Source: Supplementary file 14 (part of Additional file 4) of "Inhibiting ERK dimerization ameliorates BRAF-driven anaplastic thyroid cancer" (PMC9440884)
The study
The authors treat four human anaplastic thyroid carcinoma cell lines, two with BRAF mutations (8505c, OCUT2) and two with RAS mutations (CAL62, HTH83), with DEL-22379, described as an ERK dimerization inhibitor, or with the MEK inhibitor U0126, and test signaling and tumor-related behavior.

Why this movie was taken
It is one example from the scratch wound assay of cell migration. A confluent layer was treated with mitomycin C for 2 h to halt proliferation, scratched to make a cell-free gap, washed, and filmed in medium with 10% serum plus vehicle (DMSO), DEL-22379 (1 or 2.5 µM) or U0126 (10 µM). The file has no specific caption; from file order it is probably OCUT2 cells with vehicle, but both line and treatment are unsure. Single panel, transmitted light in grey, no fluorescent marker. 49 frames; recordings lasted 20–24 h; frame interval and scale are not given.

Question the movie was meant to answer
How do the cells bordering the gap behave over time, and how does the cell-free area change, if at all?

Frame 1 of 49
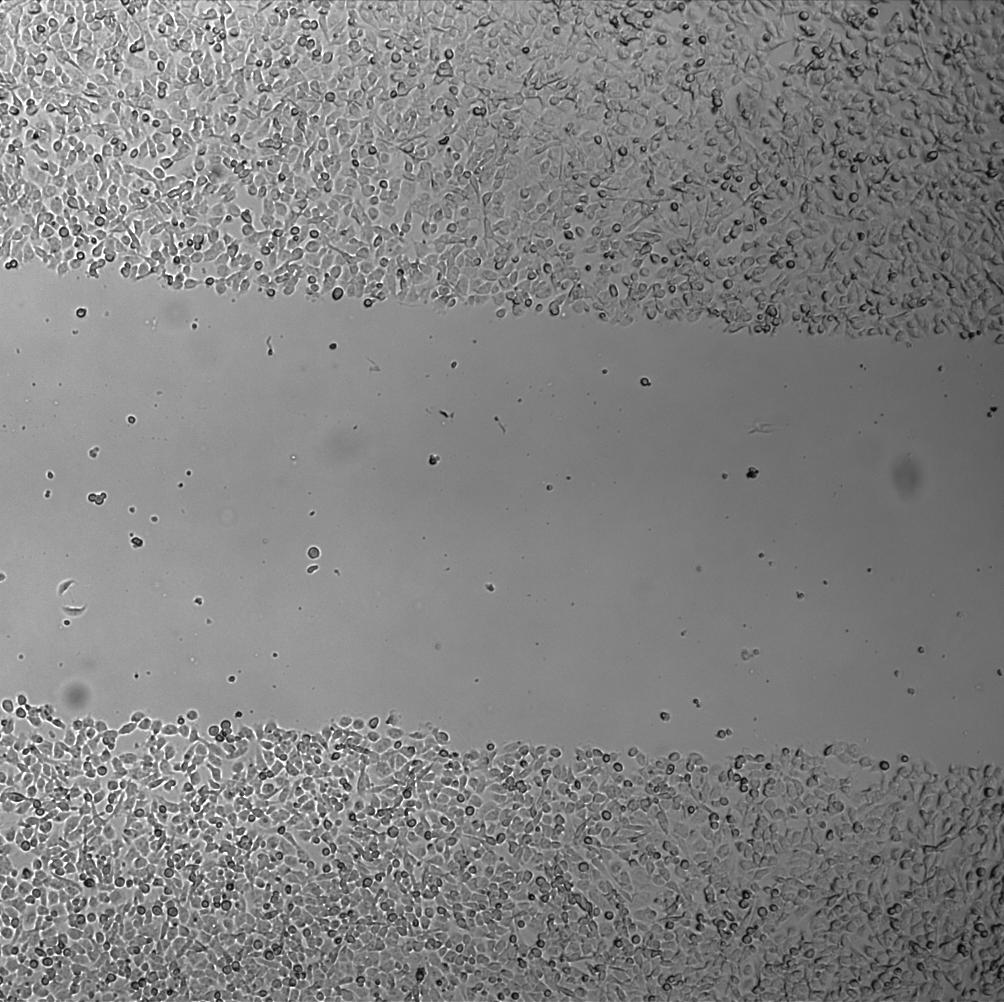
These are human anaplastic thyroid carcinoma cells, a dedifferentiated tumour type that has generally lost thyroid epithelial character and is known to be highly invasive. In many migrating cells, losing neighbours on one side frees the margin cell to polarise: Rac- and Arp2/3-driven actin assembly pushes out a lamellipodium, new integrin adhesions grip the substrate, and myosin II pulls the rear along. Mutant BRAF or RAS keeps the ERK pathway active, and ERK can promote this cycle by regulating adhesion turnover, protrusion and motility genes, so the assay asks whether blocking it slows entry into the gap. Because mitomycin C crosslinks DNA and halts division, closure should mostly report movement and spreading rather than growth.

The layer is freshly wounded and has not yet responded. Two dense fronts of polygonal to spindle-shaped cells face each other across a gap of a little under half the field, and the margin cells are mostly compact or rounded, without broad lamellae reaching into it. Small spaces within the layer suggest loose cell-cell cohesion. Rounded cells scattered over it are probably poorly attached or dying. The gap holds mostly debris and rounded cells left by the scratch, plus a few spread ones, including two crescent-shaped cells that already look polarised.

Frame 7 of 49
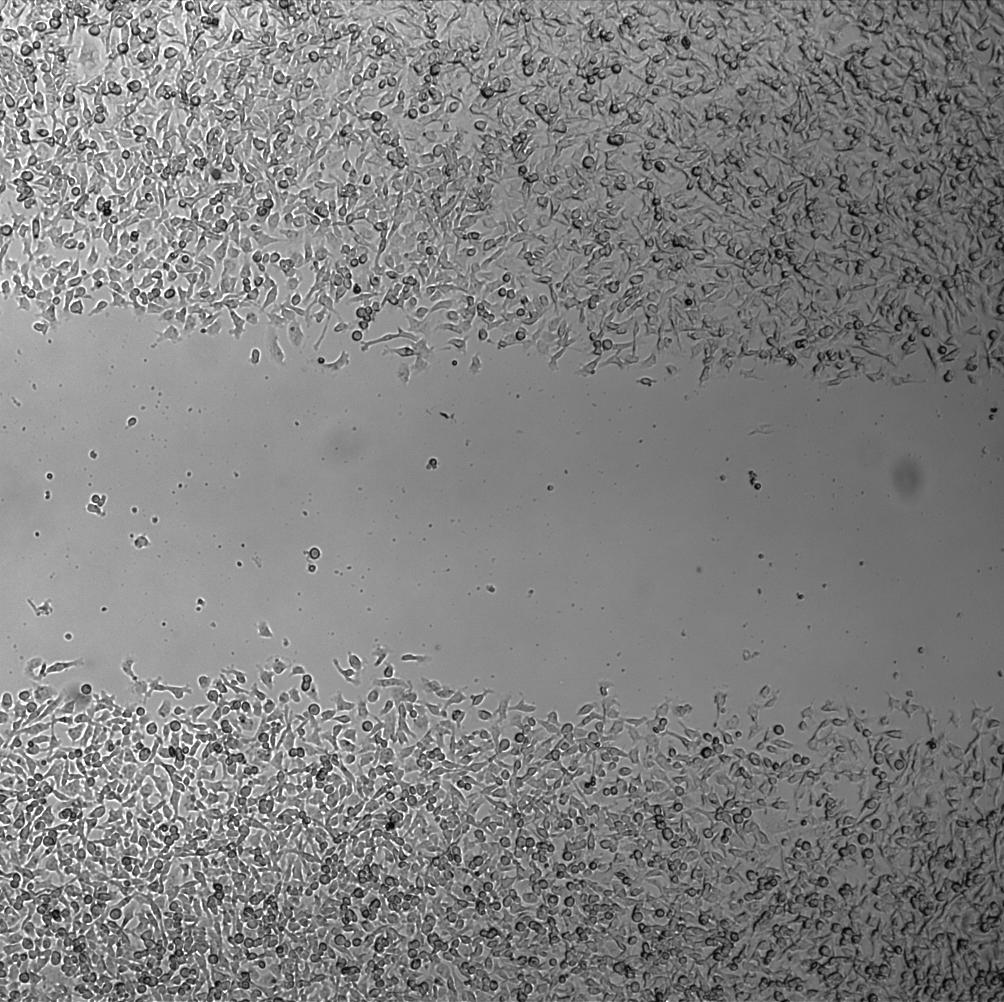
The margin cells have switched from a compact edge to active migration, and both fronts now advance, narrowing the gap by roughly a fifth. Short protrusions reach past the edge within the first frames. By the latest ones, many border cells are elongated or fan-shaped, and several have separated from the layer and sit alone ahead of it. This suggests largely individual, mesenchymal-type crawling, with weak cell-cell adhesion, rather than an epithelial sheet pulled forward intact. Actin-driven protrusion and adhesion turnover probably power it.

Only the strip just behind each front loosens, with more spaces between elongated cells, as expected if border cells pull away from their neighbours. Deeper in the layer the cells stay packed, so the edge rows spread out rather than the whole layer thinning. Rounded cells also look more numerous there; detachment, mitomycin stress or transient rounding could each explain that.

Some rounded cells I took for scratch remnants are alive: a small cluster in the gap is putting out protrusions and spreading. The early advance shows motility is not abolished, but cannot identify the treatment.

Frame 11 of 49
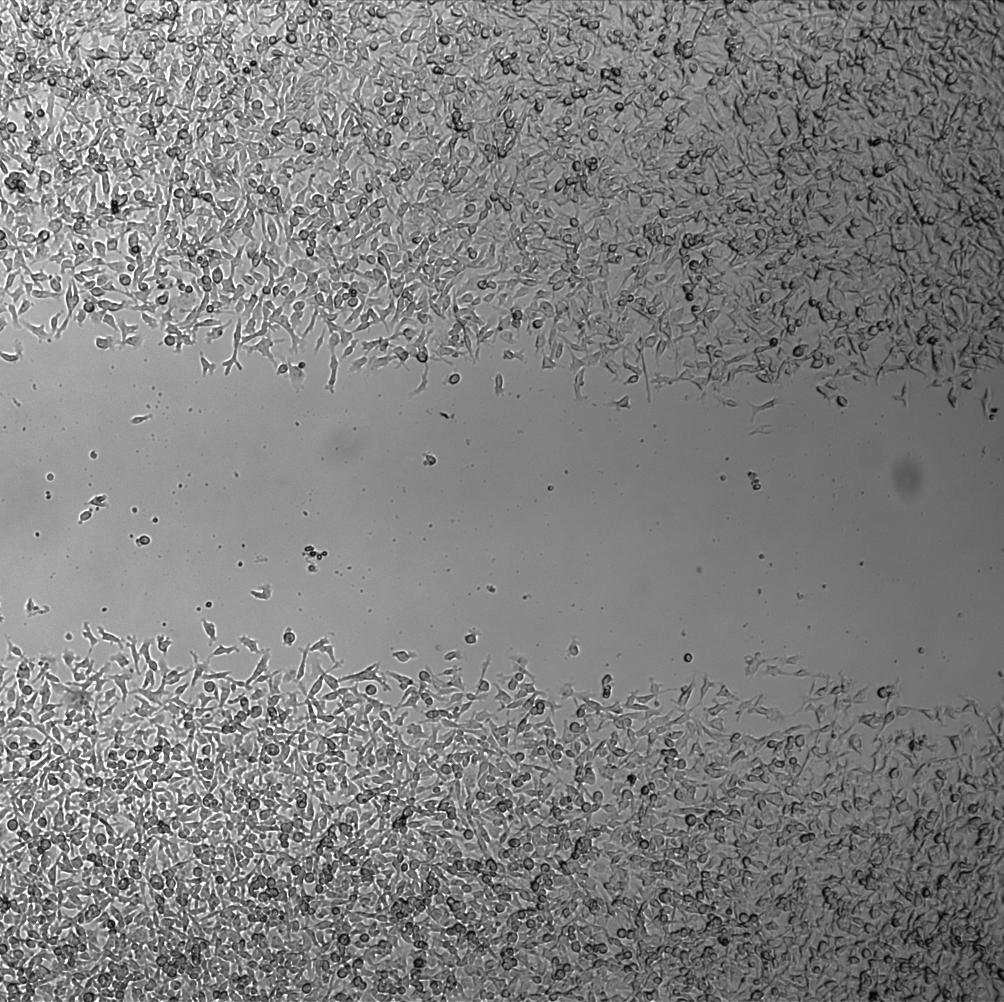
The cells of both fronts keep crawling inward, more clearly polarised than before, and the gap loses roughly another tenth to sixth of its width. Many border cells now stretch perpendicular to the wound, with narrow bodies and fanned or forked tips pointing into the free space. Forked tips suggest competing protrusions, which probably resolve when one gains stronger adhesion. The advance is ragged and uneven along the margin. A few cells still lead alone, but the front catches up with some as they round and stall, so single-cell progress looks intermittent.

Two rounded cells just ahead of the lower front each become a doublet, one a frame after the other. This is the first hint that some cells still divide after mitomycin, though two touching cells could look alike.

The stranded cells diverge in fate. One near the upper front turns from rounded to spindle-shaped, and the cluster noted earlier loosens as its members extend. Another cell, lower in the gap, retracts its protrusions and rounds up, so spreading is reversible here. A nearby rounded cell breaks into several small bodies, consistent with apoptosis, though its cause is unclear.

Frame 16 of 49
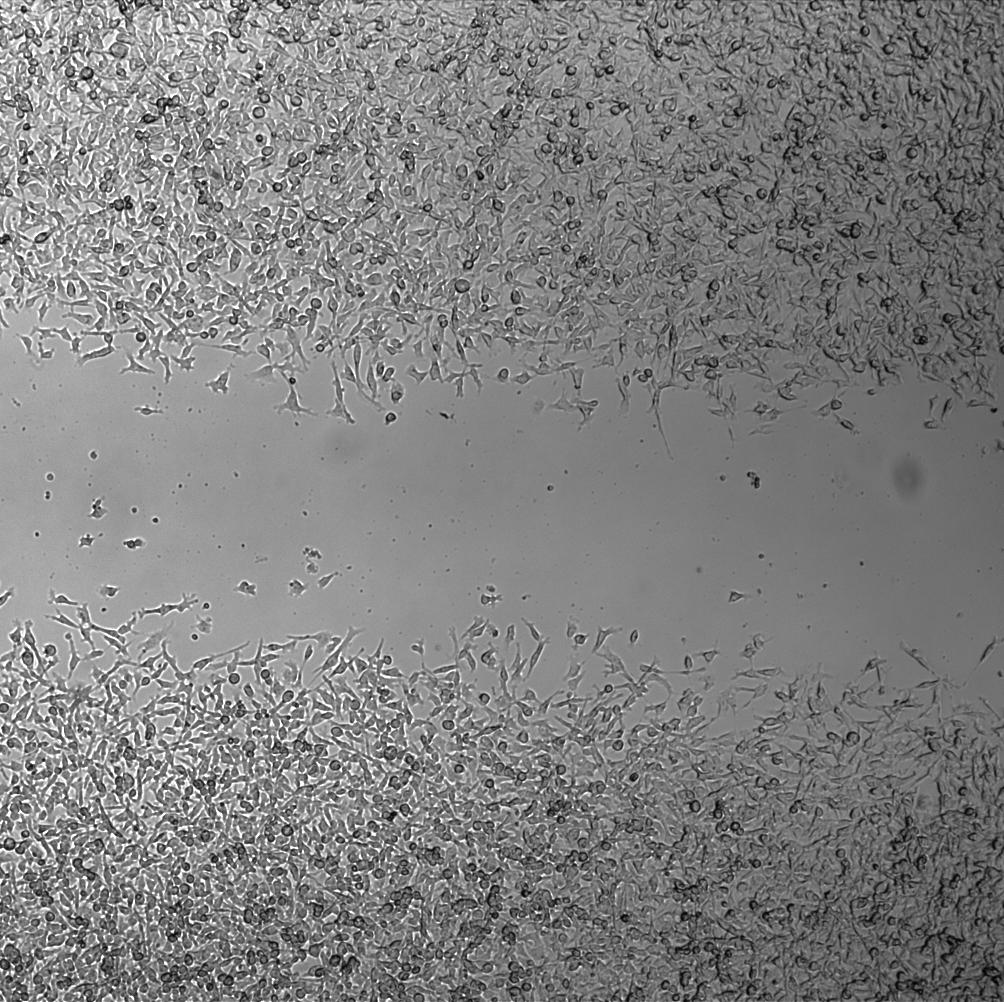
The cells of both fronts keep migrating inward, and the gap loses roughly another tenth of its width, but the fronts now close at about half their initial speed. Motility persists well beyond the first wounding response while its fast early phase fades. The border cells probe by long extensions: one at the upper front stretches a slender process far ahead, then shortens while its tip broadens into a fan. This probably reflects a thin protrusion gaining new adhesion while myosin contraction draws the body in, though partial retraction would look similar. Another upper-front cell holds a very long, thin process into free space.

Along part of the lower front, elongated cells line up end to end, almost parallel to the margin. They may follow or contact one another loosely, so the migration is not purely solitary.

The stranded cells vary. One compact cell drifts toward the upper front and now lies beside it; the nearby spindle-shaped cell rounds and re-elongates with little net travel. Other remnants gain small protrusions, showing that shape change alone does not guarantee displacement.

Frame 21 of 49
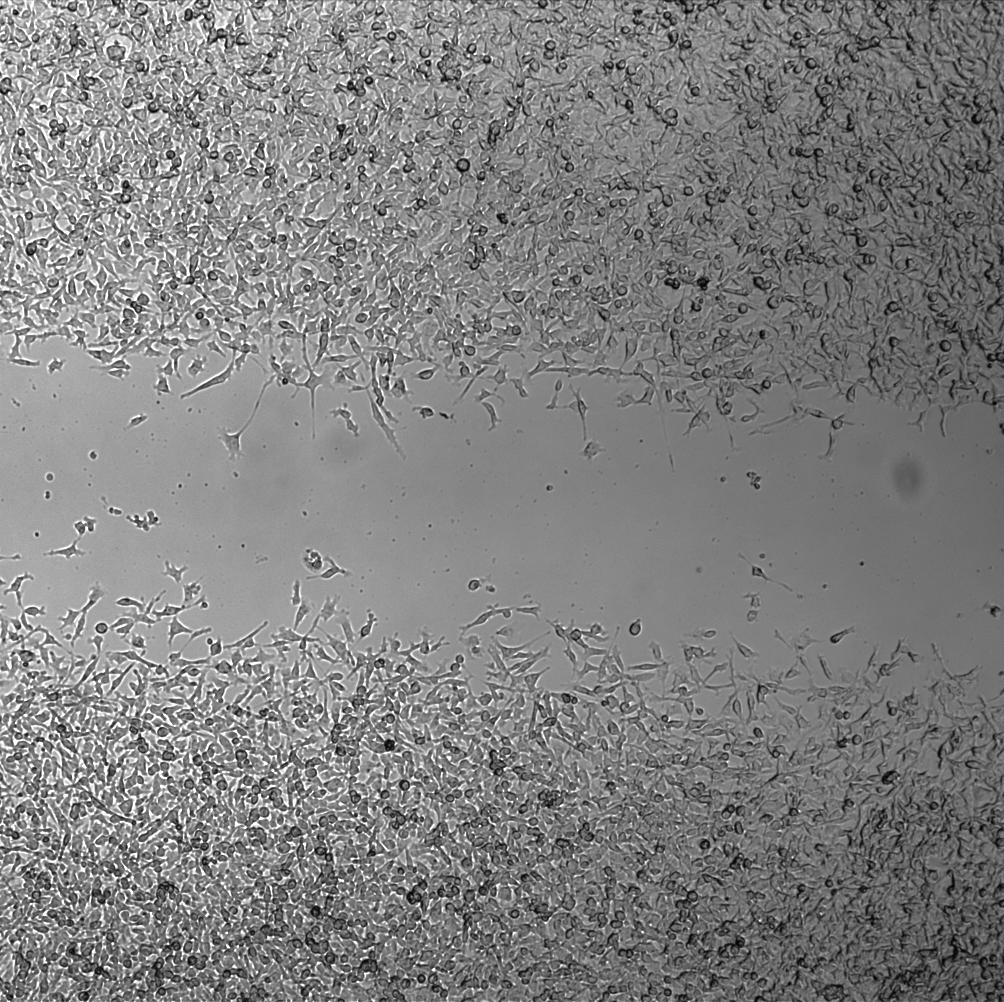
The cells of both fronts keep invading, and the gap narrows by roughly another tenth, at about the reduced pace of the previous interval. At the upper front, a fan-shaped cell end now lies far out in the free space, joined to the margin by a long, thin strand. Its leading end has probably advanced faster than myosin contraction and adhesion release can free the rear. Neighbouring border cells also extend narrow processes into the gap. The very long process seen earlier persists mostly as a faint thread, perhaps a retraction fibre still stuck to the substrate after the body withdrew.

At the lower front, the end-to-end lines break up within a few frames as their cells turn and fan out, which weakens my suggestion that they follow one another; contacts here look brief. The advancing front takes in several stranded cells. Another stranded cell elongates and shifts slowly toward mid-gap, trailing a thin tail, so some cells can polarise and move without the margin.

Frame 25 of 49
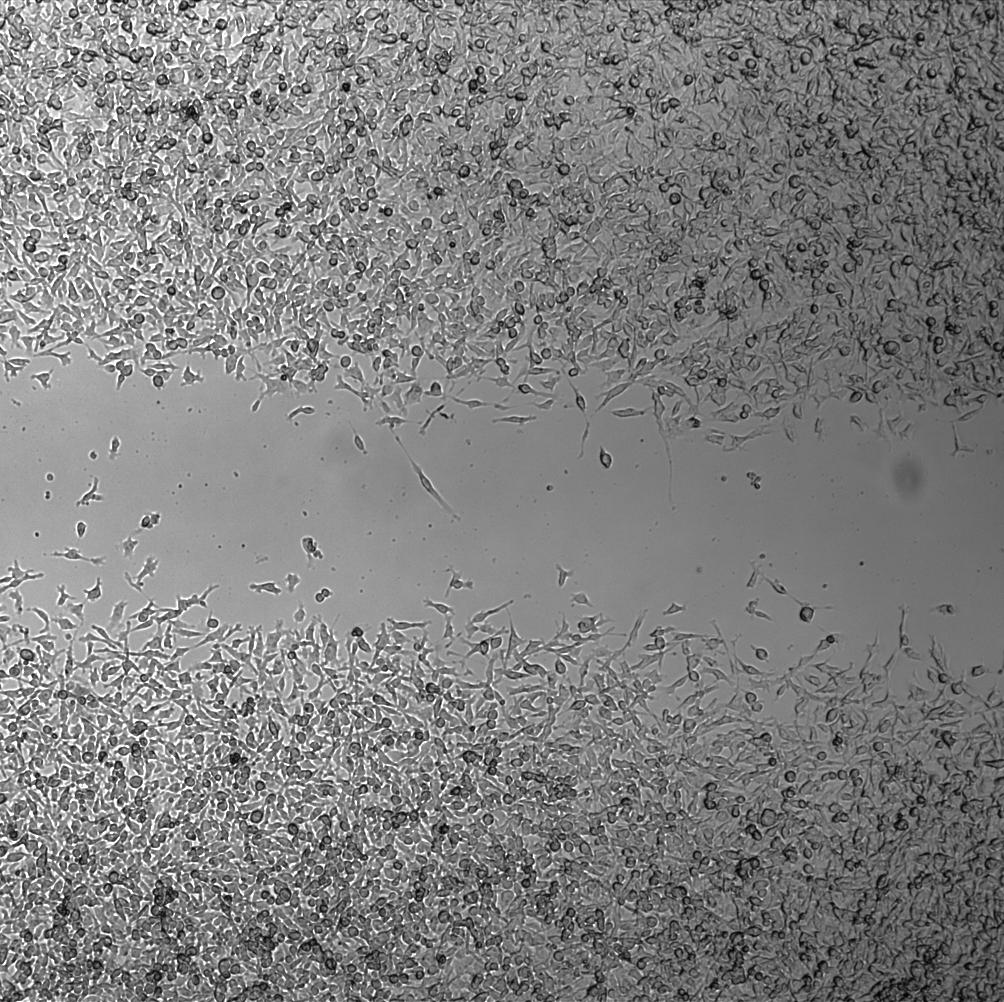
The cells of both fronts keep invading, narrowing the gap by roughly another tenth, but reaching far ahead does not guarantee progress. One spindle-shaped cell has left the upper margin and crawls toward mid-gap, trailing a thin tail. In contrast, the fan-shaped cell end I described there pulls back to the margin over a few frames. Its rear grip probably outlasted the front adhesions, so contraction drew the body backward. The faint thread I called a retraction fibre now reaches farther into the gap, which favours a growing process instead.

At the lower front, more cells crawl ahead singly, and one nears the stranded cluster. A long-rounded stranded cell nearby now puts out protrusions, so rounding need not mean death. A spindle ahead of the same front, which had drawn in its long process and rounded, becomes a doublet and then two separate, elongated cells in successive frames. That sequence favours division despite mitomycin. Another cell farther along rounds and then appears as two small bodies; division or apoptotic fragmentation could explain it.

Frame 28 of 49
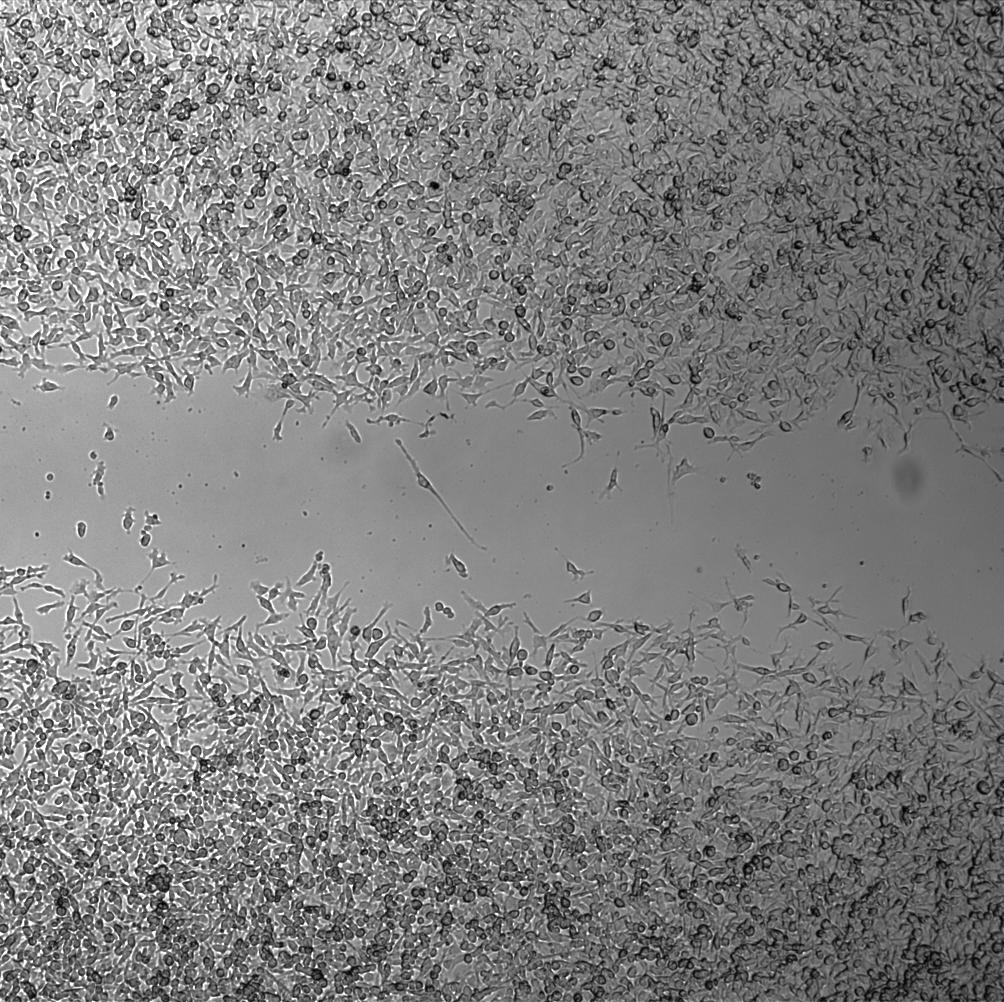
The cells of both fronts keep migrating, narrowing the gap by up to a tenth, with most of the gain from the lower front, and more border cells appear to divide. Ahead of the lower margin, an elongated cell rounds up, becomes a doublet one frame later, then is replaced by spread cells at the same spot. The pair I left open last time likewise gives way to flattened, protruding cells, and farther along another rounded cell becomes a doublet. Respreading argues against apoptotic fragmentation and favours mitosis, so mitomycin probably did not stop every division, although crawling still explains most of the closure.

The solitary mid-gap spindle cell lengthens its leading process markedly while its body barely moves. Protrusion is probably outrunning contraction and rear release. Elongated cells from the lower front reach and contact a stranded rounded cluster, bringing it into the advancing margin.

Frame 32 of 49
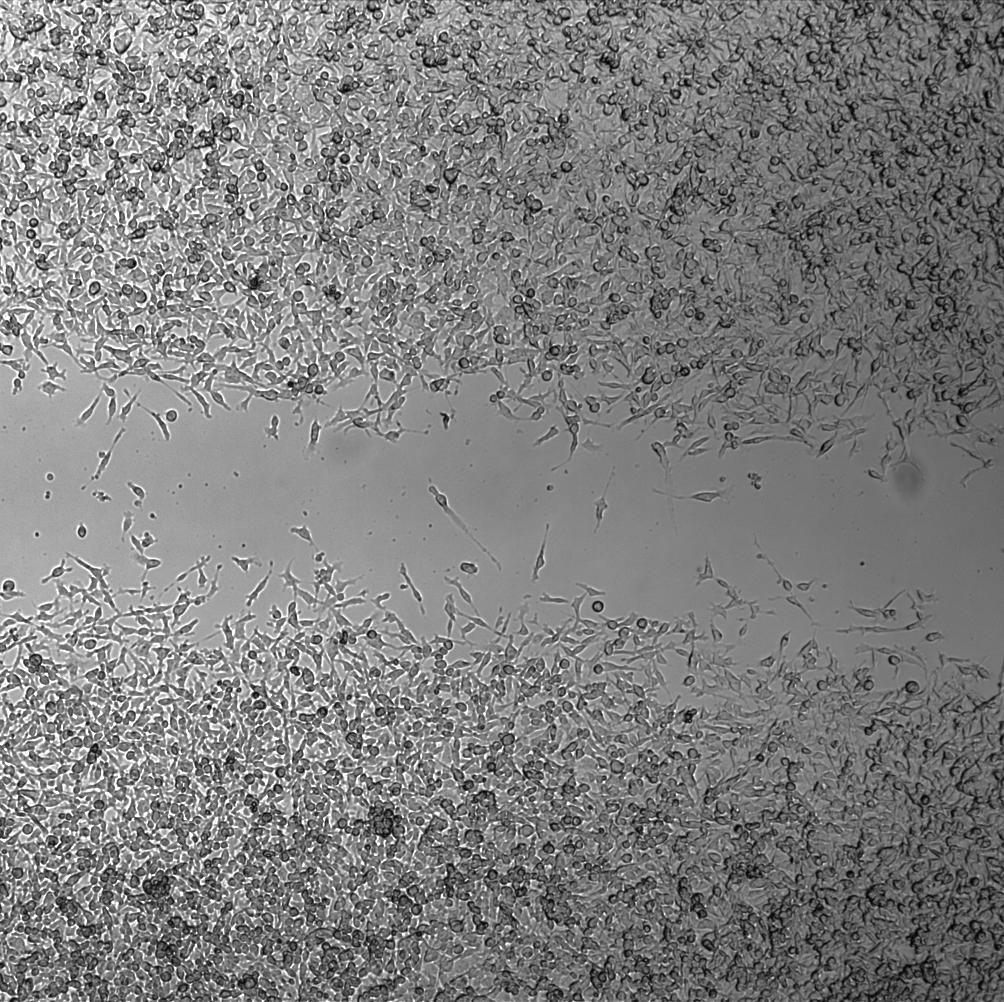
The cells of both fronts keep invading, but the dense margins gain little, probably less than a tenth of the gap; most new reach comes from single cells. Several spindle-shaped cells leave the upper front on one side. A border cell's long process also appears to separate from the margin and shorten into an isolated compact cell, consistent with rear adhesions releasing.

The solitary mid-gap cell now completes part of the step it had stalled on: its rear pulls in and its body moves forward while its leading tip advances only slightly, so the cell shortens. This supports the idea that protrusion had outrun contraction and rear release.

Two neighbours ahead of the lower front round up together. One becomes a doublet in the next frame and then two spread cells, as in division; the other is still a smooth sphere several frames later, perhaps delayed in mitosis by DNA damage, perhaps only detached.

Direction is not fixed by the wound, because a fan-shaped cell ahead of the upper front becomes a spindle lying almost parallel to the margin. In the stranded group, one cell stretches toward the upper front, and another rounds up and then appears to respread; division or simple transient rounding would fit.

